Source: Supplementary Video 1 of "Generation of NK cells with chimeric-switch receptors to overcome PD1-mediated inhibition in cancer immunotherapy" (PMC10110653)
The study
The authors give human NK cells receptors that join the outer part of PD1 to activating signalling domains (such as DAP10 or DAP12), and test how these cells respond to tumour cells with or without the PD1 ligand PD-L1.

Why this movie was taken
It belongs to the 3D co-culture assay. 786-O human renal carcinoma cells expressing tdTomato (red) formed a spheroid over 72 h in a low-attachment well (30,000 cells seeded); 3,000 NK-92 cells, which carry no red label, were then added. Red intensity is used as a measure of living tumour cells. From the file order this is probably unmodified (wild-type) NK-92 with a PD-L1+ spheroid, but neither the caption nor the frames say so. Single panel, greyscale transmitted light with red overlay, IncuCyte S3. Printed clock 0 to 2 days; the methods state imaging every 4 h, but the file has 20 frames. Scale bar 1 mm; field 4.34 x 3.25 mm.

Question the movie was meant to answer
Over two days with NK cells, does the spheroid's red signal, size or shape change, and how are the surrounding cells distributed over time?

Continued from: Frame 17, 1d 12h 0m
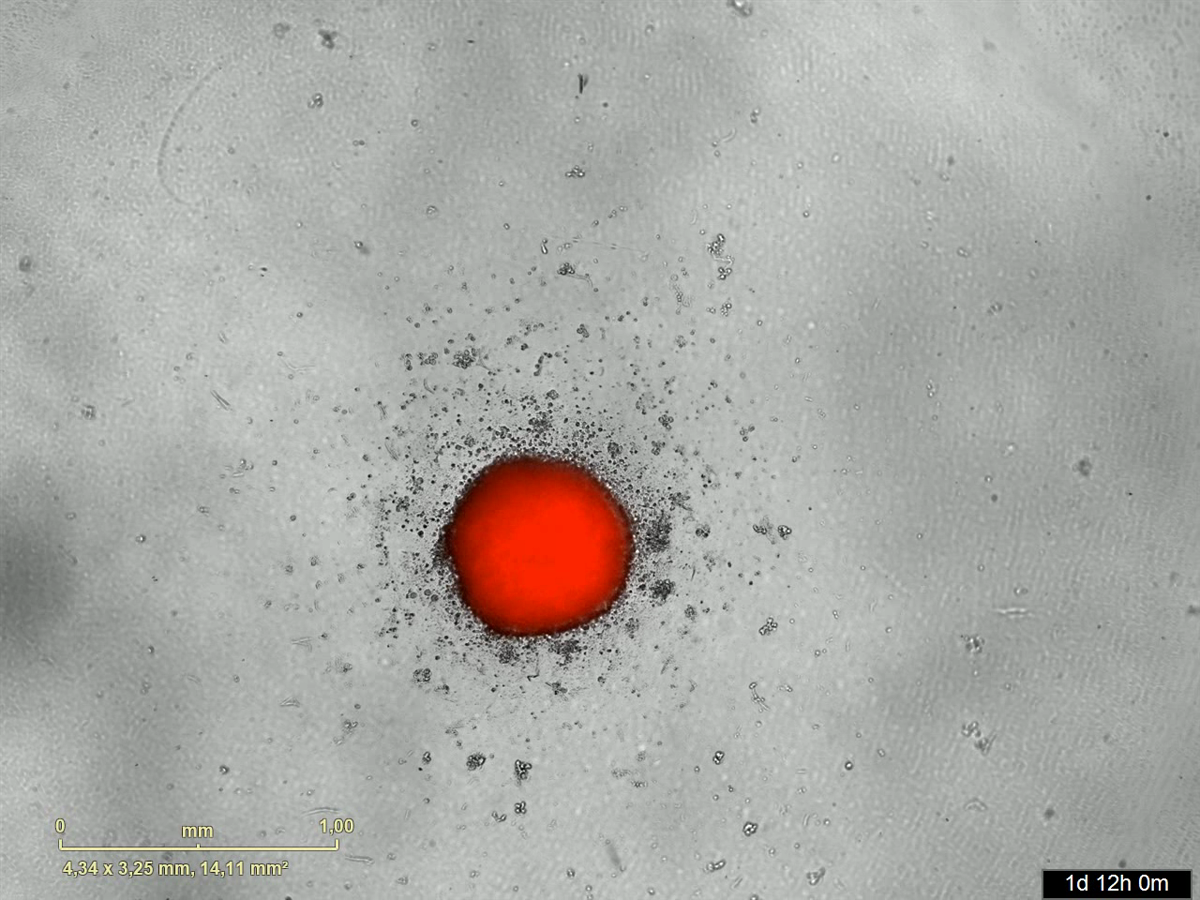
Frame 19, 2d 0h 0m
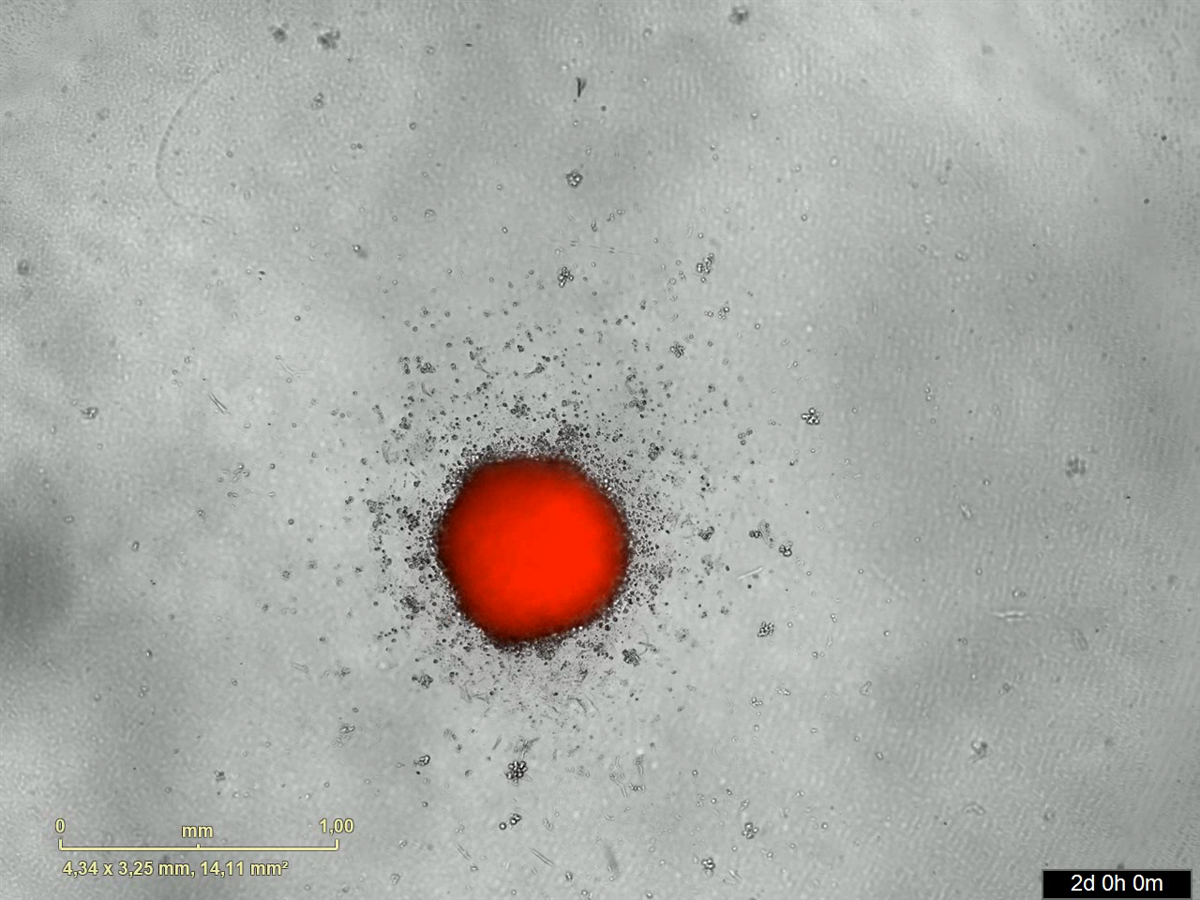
The tumour is widening slightly rather than shrinking: its tdTomato outline grows by about 2% in 12 h, back to its starting width. Almost all the added area lies in the dim margin, while the brightest zone stays the same size, so loosening, flattening or a coat of attached cells fits at least as well as tumour-cell proliferation. Width alone is therefore a poor guide to survival. Compared with the start, the brightest zone is about 28% smaller and the displayed tdTomato about 12% lower, so modest surface killing remains possible, as does shading by overlying cells. Most of the tumour still retains tdTomato after two days of contact, and the saturated centre still cannot report core viability.

The presumed NK-92 cells keep exchanging partners. Both clusters on the right flank had left their places by 42 h although the tumour edge had not advanced over them, so they probably dispersed; one smaller group nearby may be a remnant. The left bulge blended into the rim. Farther out, two neighbouring clusters gave way to one larger clump after 42 h, probably by fusion. Elongated forms below the tumour could be crawling cells or debris. Persistent crowding shows access, not effective killing; that limited outcome would fit an unmodified control, but cannot identify it.

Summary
Living 786-O cells hold together as a tdTomato-producing ball, while unlabelled cells, presumably mostly NK-92, must reach its surface to kill by contact. At 0 h those cells were scattered. Within 1-2 h they gathered on one side and stuck into clusters up to about 0.15 mm across, too fast for division; NK-92 is known to grow as aggregates and to double in about 36 h (PMC6534912). By 4 h the largest had disappeared at or beneath the tumour edge. By 12 h the tumour itself had moved about 0.27 mm, with a sideways shift toward the crowded side, and loose cells, small clusters and fine particles surrounded it. From 12 to 48 h clusters formed, merged and dispersed while a cuff of cells persisted. The tumour stayed compact: its tdTomato outline widened by about 4% to 5 h, narrowed by about 7% to 27-28 h, and returned to its starting width of about 0.65 mm by 48 h. Its margin became dimmer. Surface killing was probably limited, although regrowth could have hidden some loss.

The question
Partly answered. Size and shape changed little: the ball remained rounded with shallow corners. tdTomato stayed strong, but by 48 h the brightest zone was about 28% smaller and the displayed signal about 12% lower than at 0 h. Covering cells or focus could also dim the margin, and saturation hides changes in the core. Three other wells of the set, with similar unlabelled cell numbers at 0 h, give a scale. In two of them a thick dark shell formed, the displayed tdTomato fell by about 40-50% and the area above the same brightness cut-off shrank by 30-40%; this well and the remaining one lost only about 10-20% of signal and 5% or less of area. This well therefore shows weak tumour loss, and the assay could have shown strong loss. The distribution of the surrounding cells is clear: scattered at 0 h, clustered on one side at 2 h, around the tumour at 12 h, and in a persistent cuff at 28 and 48 h. Without a tumour-only well, killing cannot be separated from growth, and the effector type in each well remains unknown.

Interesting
First, the clusters are reversible: they assembled within two hours, then many dispersed. This could reflect changing NK-NK adhesion, or cells leaving to engage the tumour. I am confident of the turnover, not its cause. Label the NK cells and track them, with and without blocking LFA-1.

Second, the tumour and the surrounding cells converged on a common place, the tumour moving about 0.3 mm overall. The tumours of the four wells started up to about 0.65 mm apart relative to the field and ended within about 0.2 mm of one another, so passive settling toward the low point of a curved well is likely, and crowding need not mean chemotaxis. Inert beads or fixed NK cells should gather equally if so; a flat, non-adhesive chamber would test homing.

Third, the ball's tdTomato outline narrowed and re-expanded while its dim margin broadened and particles and elongated forms accumulated nearby. Even in the wells with strong loss, the outermost edge of faint tdTomato barely retracted, so dying surface cells may stay attached and the width can mislead. Surface death offset by proliferation is possible, but covering cells or loosening is equally plausible here; confidence is low. A tumour-only control, a caspase dye, and sections stained for Ki-67 and CD56 would distinguish these and identify the elongated forms.

